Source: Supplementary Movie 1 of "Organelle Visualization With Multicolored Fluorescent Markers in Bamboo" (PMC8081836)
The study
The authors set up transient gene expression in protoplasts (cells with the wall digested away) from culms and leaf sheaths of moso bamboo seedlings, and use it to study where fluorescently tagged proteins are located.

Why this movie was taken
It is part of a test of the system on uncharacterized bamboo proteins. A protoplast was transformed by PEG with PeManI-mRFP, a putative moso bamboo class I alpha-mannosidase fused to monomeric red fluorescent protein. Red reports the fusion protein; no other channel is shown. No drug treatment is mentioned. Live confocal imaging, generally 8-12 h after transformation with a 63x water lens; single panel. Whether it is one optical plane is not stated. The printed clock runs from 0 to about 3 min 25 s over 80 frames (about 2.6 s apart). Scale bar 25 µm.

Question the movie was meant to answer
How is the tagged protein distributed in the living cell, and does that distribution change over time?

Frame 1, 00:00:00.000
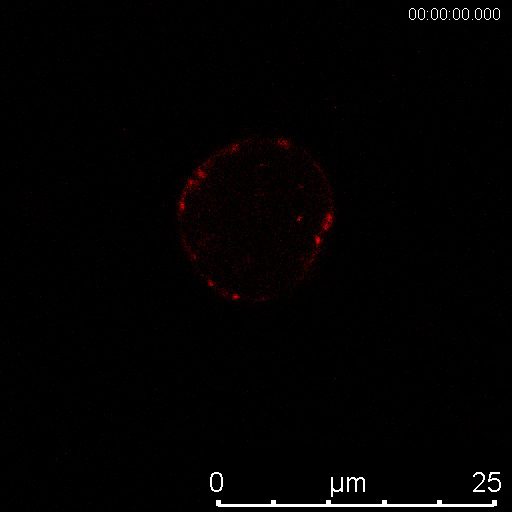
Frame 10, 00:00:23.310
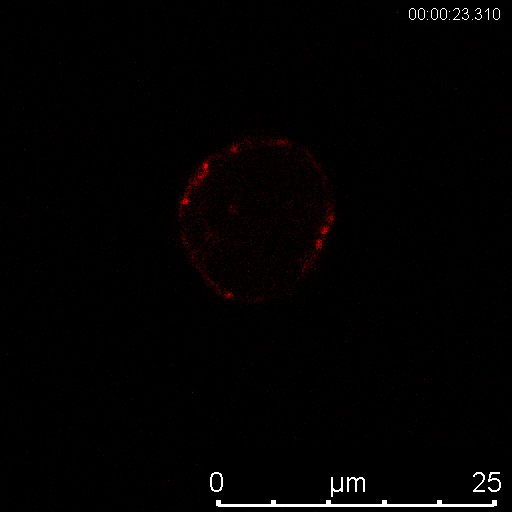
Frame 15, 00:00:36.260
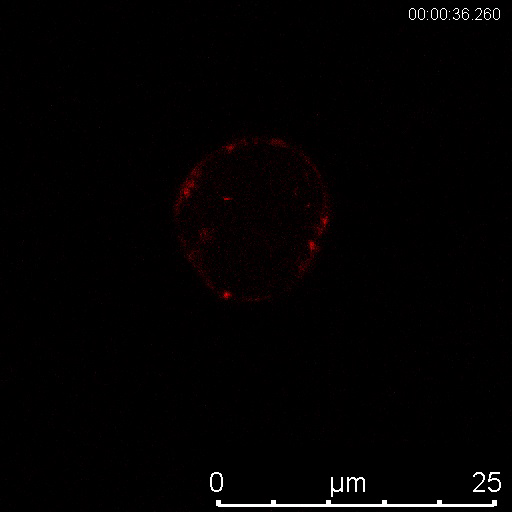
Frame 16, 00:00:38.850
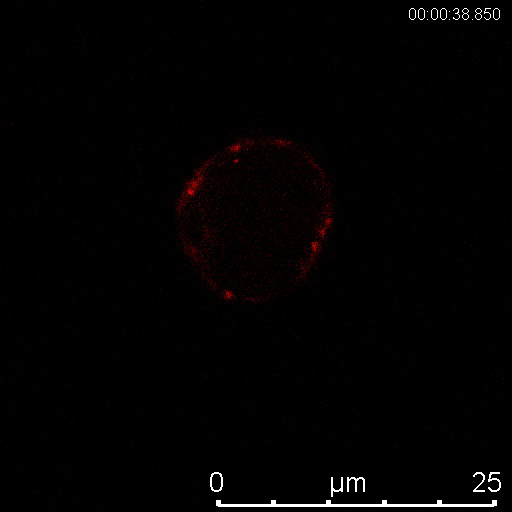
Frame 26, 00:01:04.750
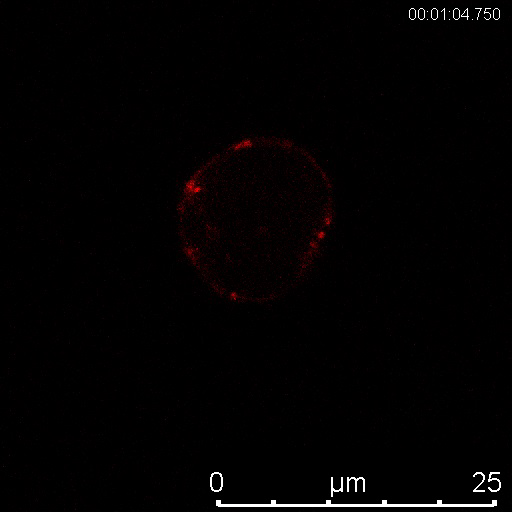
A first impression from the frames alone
Interior spots may be diffusing inside the vacuole and not running along strands. Seen: compact interior spots usually last one or two frames, appear in scattered places and show no repeated line of travel. When linked, their steps are about 1-3 µm per 2.6 s. Established physics: a free 0.5-1 µm particle in a watery lumen has a Stokes-Einstein diffusion coefficient of about 0.4-0.9 µm²/s. It would therefore move about 2-3 µm in the plane per frame and leave a thin optical section quickly. Inference: the apparent 1 µm/s does not require myosin. Some spots could be autophagic bodies or other vacuolar inclusions carrying the fusion, especially as mRFP tolerates acidic compartments. The notes considered only strands and focus changes.

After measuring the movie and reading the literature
Brief spots inside a bamboo cell, cause unresolved
In one bamboo cell, small red spots really do flash up deep inside, mostly for a single frame, but the movie is too slow to follow them and has no vacuole marker, so it cannot tell loose particles in the vacuole from Golgi bodies carried on fine strands.

A single bamboo protoplast expressing a Golgi mannosidase tagged with mRFP shows a ring of bright, slow spots at its cortex and, now and then, compact spots deep inside. Are those loose particles in the vacuole, or Golgi bodies on strands? The tests that would decide (fast imaging, a tonoplast marker, actin and vacuole inhibitors) do not exist here, so the mechanism stays untested.

What is seen: the spots are real. The core holds 74 positive peaks above 8 sd against one negative. They are brief: only 13 of 123 checks find signal in the same place one frame away, whereas 81% of 561 rim spots have a neighbour within 0.36 µm. The interior population moves, or leaves the plane, much faster than the rim population.

What fails: the reader's 1-3 µm steps. Next-frame pairs at 1-3 µm number 14, against 15.1 expected from distant frames. Only pairs below 1 µm beat chance, 7 of 62 against 2.0. No speed or diffusion coefficient can be read from such links.

Strands: the fusion faintly labels cortical cytoplasm, so a lasting strand in the plane should glow. Added lines at about a sixth of rim brightness would have stood out in the deeper core, and none did; nor do 41 bright spots carry a halo. Thin, brief or steep strands remain possible.

Diffusion: scan-line jitter resembles a diffusing particle in simulation, but real rim spots are almost as irregular (axis ratio 1.43 against 1.59, p=0.013) and an earlier measure found no difference. Worse, 48 of 63 events lie in the upper part and 47 of 63 in the first half. Simulated well-mixed particles at the reader's D of about 0.6 µm²/s rarely or never do this and give fewer close pairs than seen; D near 0.2 fits the pairs better.

The paper says only 'small mobile vesicles'. Figure 7B, one of three PeManI panels, has interior red spots without green cis-Golgi partners, though another inner spot there has one. Supplementary Figure 4B shows an interior PeERD2 object cut into stripes, in both colours. Motion during sequential scanning could explain each.

Random motion of autophagic bodies, taken to be in the plant vacuole, is already published with tracks (PMC11542923); Golgi movement at 0.72 µm/s is equally ordinary (PMC8514473). What would be new is only the cargo and species.

Verdict: spots confirmed, steps not, mechanism undecided; lumenal particles about 45%, strand traffic 35%, a mixture 15%.

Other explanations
1. Golgi bodies or vesicles on thin, changing or steep transvacuolar strands, about 35%. For: the paper assigns the fusion to cis-Golgi; tobacco Golgi average 0.72 µm/s and myosin-receptor puncta reach 1-9 µm/s; DIC in Figure 7B shows strand-like material inside that cell; events are biased to one region (48 of 63). Against: no strand in the averages, no halo, no line of travel. Thin, brief or out-of-plane strands escape all these tests.

2. Mixture of a few slow or out-of-focus bodies and fast ones, about 15%. For: excess close pairs at lags 1 and 2 and the persistent blurred patch. Against: only 7 close next-frame pairs.

3. Noise, compression or detector hits, below 5%. Against: 45 peaks to 0 above 12 sd, and none outside the cell.

4. Focus change bringing rim spots inside: unlikely. Sharp spots occur up to 6.4 µm from the edge. Slow focus drift could still contribute to the fall in number.

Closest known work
PMC11542923 (opened), nearest: in Arabidopsis leaf, a chloroplast-derived autophagic body moved smoothly, then randomly 'akin to Brownian movement'; the authors infer entry into the vacuolar lumen and cite Ishida 2008 for such motion. Same: small fluorescent bodies, possible random lumenal motion. Differs: chloroplast cargo, continuous tracks, tonoplast marker in companion movies; here a Golgi enzyme and no usable tracks. Left as new: only the cargo and species, and only if lumenal location were shown.
PMC8514473 (opened): Golgi 0.72 µm/s, receptor puncta 1-9 µm/s; supports the strand rival.
PMC12602120 (opened): ~1 µm chloroplast-derived bodies in the lumen with concanamycin A.
PMC13377104, PMC9083259, PMC9584626, PMC7139740 (opened): plant autophagic bodies or markers; no diffusing Golgi-enzyme bodies in the passages read.
PMC11495120, PMC11250848 (not opened): Golgiphagy, from abstracts only.

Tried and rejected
Detection only 1.25 µm in from the edge was dominated by moving rim spots and negative ghosts; dropped for a 2.4 µm margin. A check returned nothing; rerun as a check. The first strand filter failed; rerun in a check with injected lines as positive control. First row-jitter measure gave no difference from all rim spots. Simulated jitter looked decisive until brightness-matched rim spots were measured; kept as weak support because rim spots lie on the curved rim and may be composite. Line time is assumed from the 2.59 s frame and 256 native lines. Directed motion in strands was not simulated for pair distances, so checks do not discriminate against it.

